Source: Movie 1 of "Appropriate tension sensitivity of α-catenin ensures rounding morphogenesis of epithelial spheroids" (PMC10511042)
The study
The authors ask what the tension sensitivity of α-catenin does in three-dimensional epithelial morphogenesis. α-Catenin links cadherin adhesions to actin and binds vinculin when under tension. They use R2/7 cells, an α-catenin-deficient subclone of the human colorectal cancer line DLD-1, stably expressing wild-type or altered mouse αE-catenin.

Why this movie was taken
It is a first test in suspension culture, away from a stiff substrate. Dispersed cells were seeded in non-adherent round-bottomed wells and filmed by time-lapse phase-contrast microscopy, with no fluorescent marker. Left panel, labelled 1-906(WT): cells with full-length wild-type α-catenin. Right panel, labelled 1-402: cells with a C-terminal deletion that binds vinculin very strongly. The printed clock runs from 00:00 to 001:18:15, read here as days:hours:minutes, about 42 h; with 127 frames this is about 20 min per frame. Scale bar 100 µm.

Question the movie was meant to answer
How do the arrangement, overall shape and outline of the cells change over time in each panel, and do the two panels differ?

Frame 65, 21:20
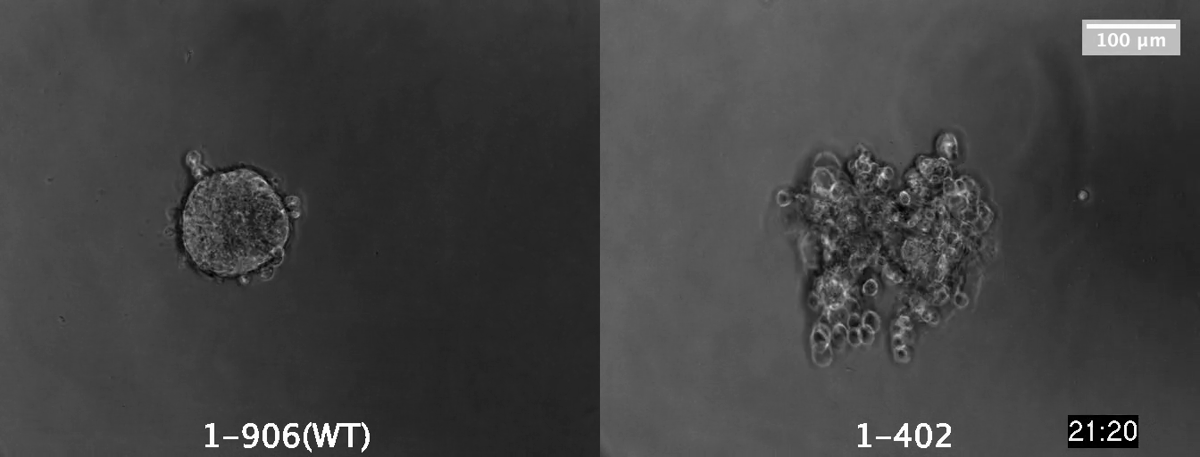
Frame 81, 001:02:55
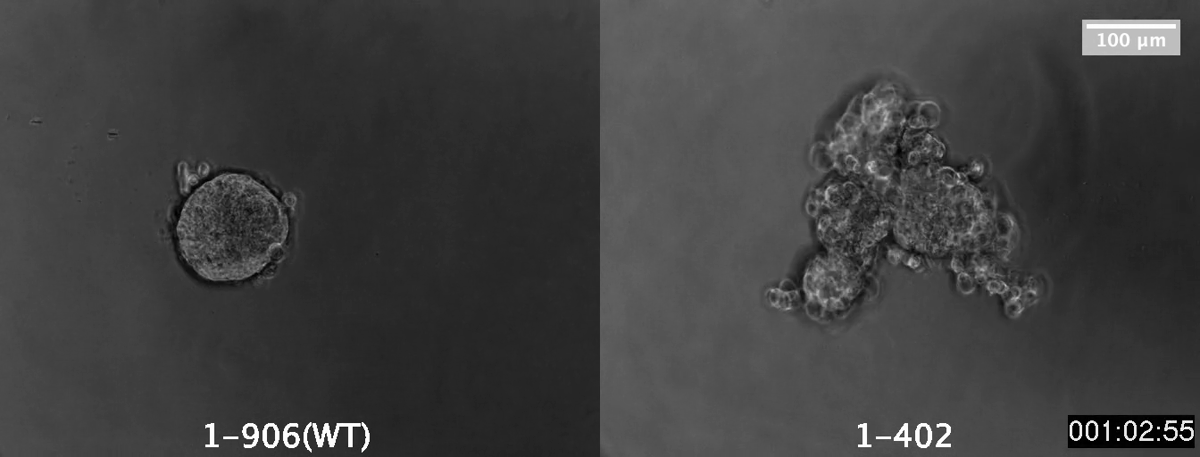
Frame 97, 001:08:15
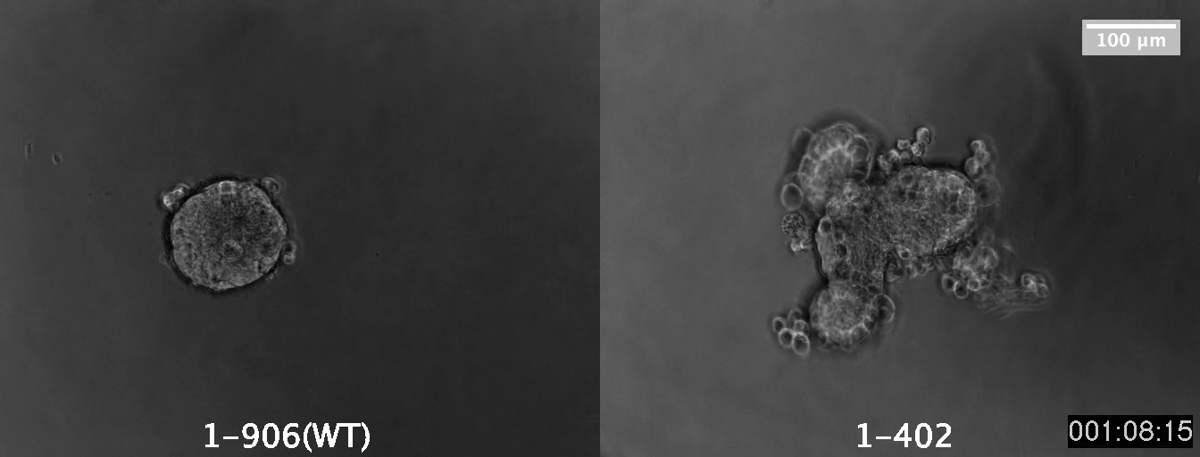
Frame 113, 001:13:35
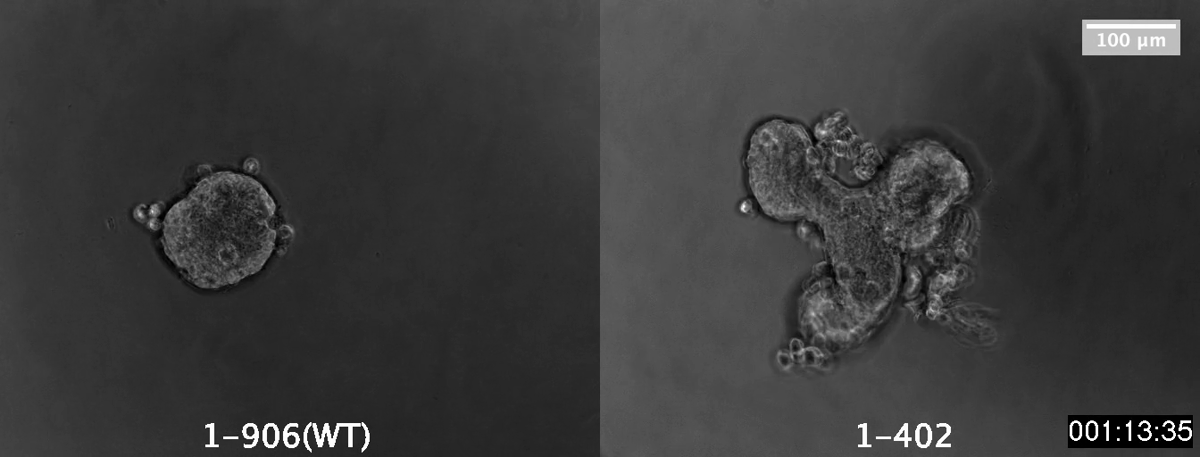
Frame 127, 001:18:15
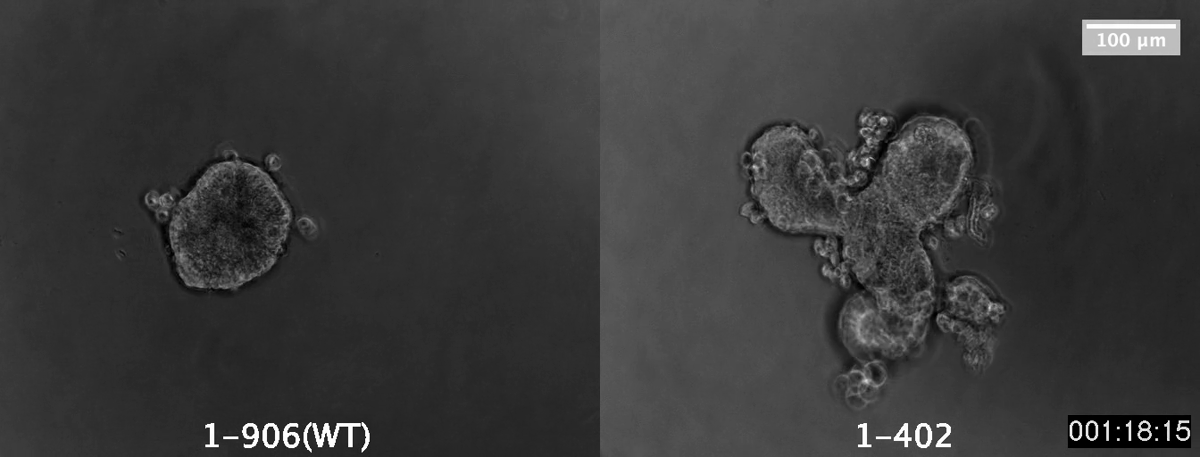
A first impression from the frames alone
The 1-402 lobes fuse quickly where they touch, but the fused tissue does not relax toward a sphere. Seen: a cleft still parts the middle mass from the larger lobe around 001:02:55 to 001:03:35. By about 001:06:15 a smooth-edged bridge has filled it. The concave notches between the arms then persist for the remaining 12 h. Known: in a simple liquid-like aggregate, surface tension drives both neck filling and the later rounding. Inference: contact spreading and large-scale cell rearrangement are separable here. The 1-402 link may allow junction zippering over one or two cell lengths while blocking the neighbour exchange needed for rounding, which resembles arrested coalescence. Larger size and an unequal start remain alternatives.

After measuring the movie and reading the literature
Mutant cell clumps join but stay three-armed
In the one filmed clump of colon-cancer cells with the truncated α-catenin, a smooth three-armed shape lasted about 12 hours without rounding; its lobes were parts of one clump from the start, and the source paper already reports and measures such failed rounding and fusion.

Of the two halves of this finding, quick fusion failed its test and only failure to round survives, in 1 of 1 filmed 1-402 aggregate here.

Quick fusion needs separate lobes that make new contact. They were never separate: they condensed within one continuous aggregate. The cleft is visible near frames 65-67, nearly absent at 73-75, straight-edged at 78-79, back at 81-85 and gone by 91. Parts shifting and compacting in place would look like this. My groove-darkness measure could not time the filling because it failed its control.

Failure to round is clear. With loose cells left out by hand, solidity goes from 0.79 to 0.72 and longest diameter from 247 to 291 µm over 12 h, with the neck at 72 µm at both ends. The automatic outline, which includes loose cells, rises slightly (0.774 to 0.825) instead of falling, and tilt and growth inflate length, so I claim absence of rounding and not elongation. One WT aggregate and one WT pair do round under automatic measurement.

Repeats are mixed. In Movie 2 single 3RE and M319G aggregates keep smooth dumbbells. But 3RE becomes oval in Movie 5 and matches WT circularity at 48 h in Fig. 3C, so this is not arrest in every strongly vinculin-binding mutant. 1-402 in Movie 5 stays irregular without smooth lobes. The L378P pair in Movie 12 keeps a narrow neck by eye; automatic outlines there are spoiled by background.

The source paper already has it. It prints this body in Fig. 1C, plots 1-402 circularity flat near 0.5 to 48 h in Fig. 3 and shows a two-lobed L378P spheroid, describes folding and reopening in L378P and measures L378P pair fusion in Fig. 8. Fig. S9 ties folding to circularity jumps in WT and L344P. It finds no difference in local displacement correlation and says that the mutation interferes with fusion rather than cell relocation, the opposite of the reader's inference. One unremarked detail, L378P contact length no longer marked different at 9 h while doublet length is, gives the reader's idea a weak hint (n = 8).

The cause is untested here. No label, no vinculin removal, no 1-402 pair fusion and no neighbour-exchange data exist for 1-402, and 1-402 also lacks actin binding. Low junction plasticity is the paper's explanation and my preferred inference. Of other papers opened, the nearest shows that loss of α-catenin slows aggregate fusion. What is left as new is only a closer description of one aggregate.

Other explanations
1) Reader's version, zippering intact with neighbour exchange blocked. For: Fig. 8C marks no significant contact difference at 9 h (about 66 against 82 µm, my reading) while doublet length differs (about 0.87 against 0.70; n = 8 L378P, 10 WT). Against: contact is significantly smaller at 4-8 h; displacement correlations show no difference for L378P and the authors reject local exchange as the main mechanism. No exchange data exist for 1-402. About 10%.
2) Larger size: equivalent diameter about 195 against 130 µm; WT-like relaxation would be about 4 h (scaling inferred from one WT pair, 2.6 h). Sole cause about 5%.
3) Raised viscosity, slow rounding rather than arrest. For: 3RE catches up by 48 h. Against: 1-402 circularity is flat from about 24 to 48 h. Not excluded; about 15%.
4) Wider, multi-lobed start. Contributes to the arms; WT also passed through an elongated stage and rounded. Not size- or shape-matched. About 15% as main cause.
5) Tilt and focus: likely explains part of the lengthening, not the persistent notches.
6) Growth: area +34%; WT also grows about 30% and stays round.
7) Stiff epithelial or matrix skin: possible, no marker. About 10%.
These overlap and need not sum to one.

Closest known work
Nearest: PMC10511042 (source, opened): same cells, same body printed, failed rounding quantified for 1-402, failed fusion for L378P. Left as new: only frame-by-frame shape numbers for one aggregate and the cleft coming and going.
PMC3563668 (opened): loss of α-catenin roughly halves fusion speed of F9 aggregates; knockout, slowed not stopped.
PMC8097322 (opened): fused airway organoids keep elongated or dumbbell shapes, ascribed to epithelial shell stiffness; cystic, no α-catenin.
PMC8358442 (opened): mature matrix-coated ovarian spheroids do not coalesce.
PMC7387529 (opened): spheroid fusion departs from the liquid-drop model.
Arrested coalescence as a physics concept: from memory, not found by search.

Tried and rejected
Movie 12 automatic neck and length: WT usable; L378P and L344P outlines swallow well-bottom texture (overlay), so L378P neck 58-88 µm and length 177-209 µm there, and its aspect ratio 1.7-1.9 in a check, are not relied on; L344P failed even though it fuses by eye. Groove darkness: failed control. Automatic 1-402 outline: includes loose cells, solidity 0.77-0.86, no steady fall after frame 91 (0.774 at 91, 0.825 at 127), which disagrees with the fall in hand tracing; neither shows rounding. Movie 2 automatic shape includes loose cells; R551E and R326E are irregular as well but not dumbbells. Literature searches without a closer paper: checks.

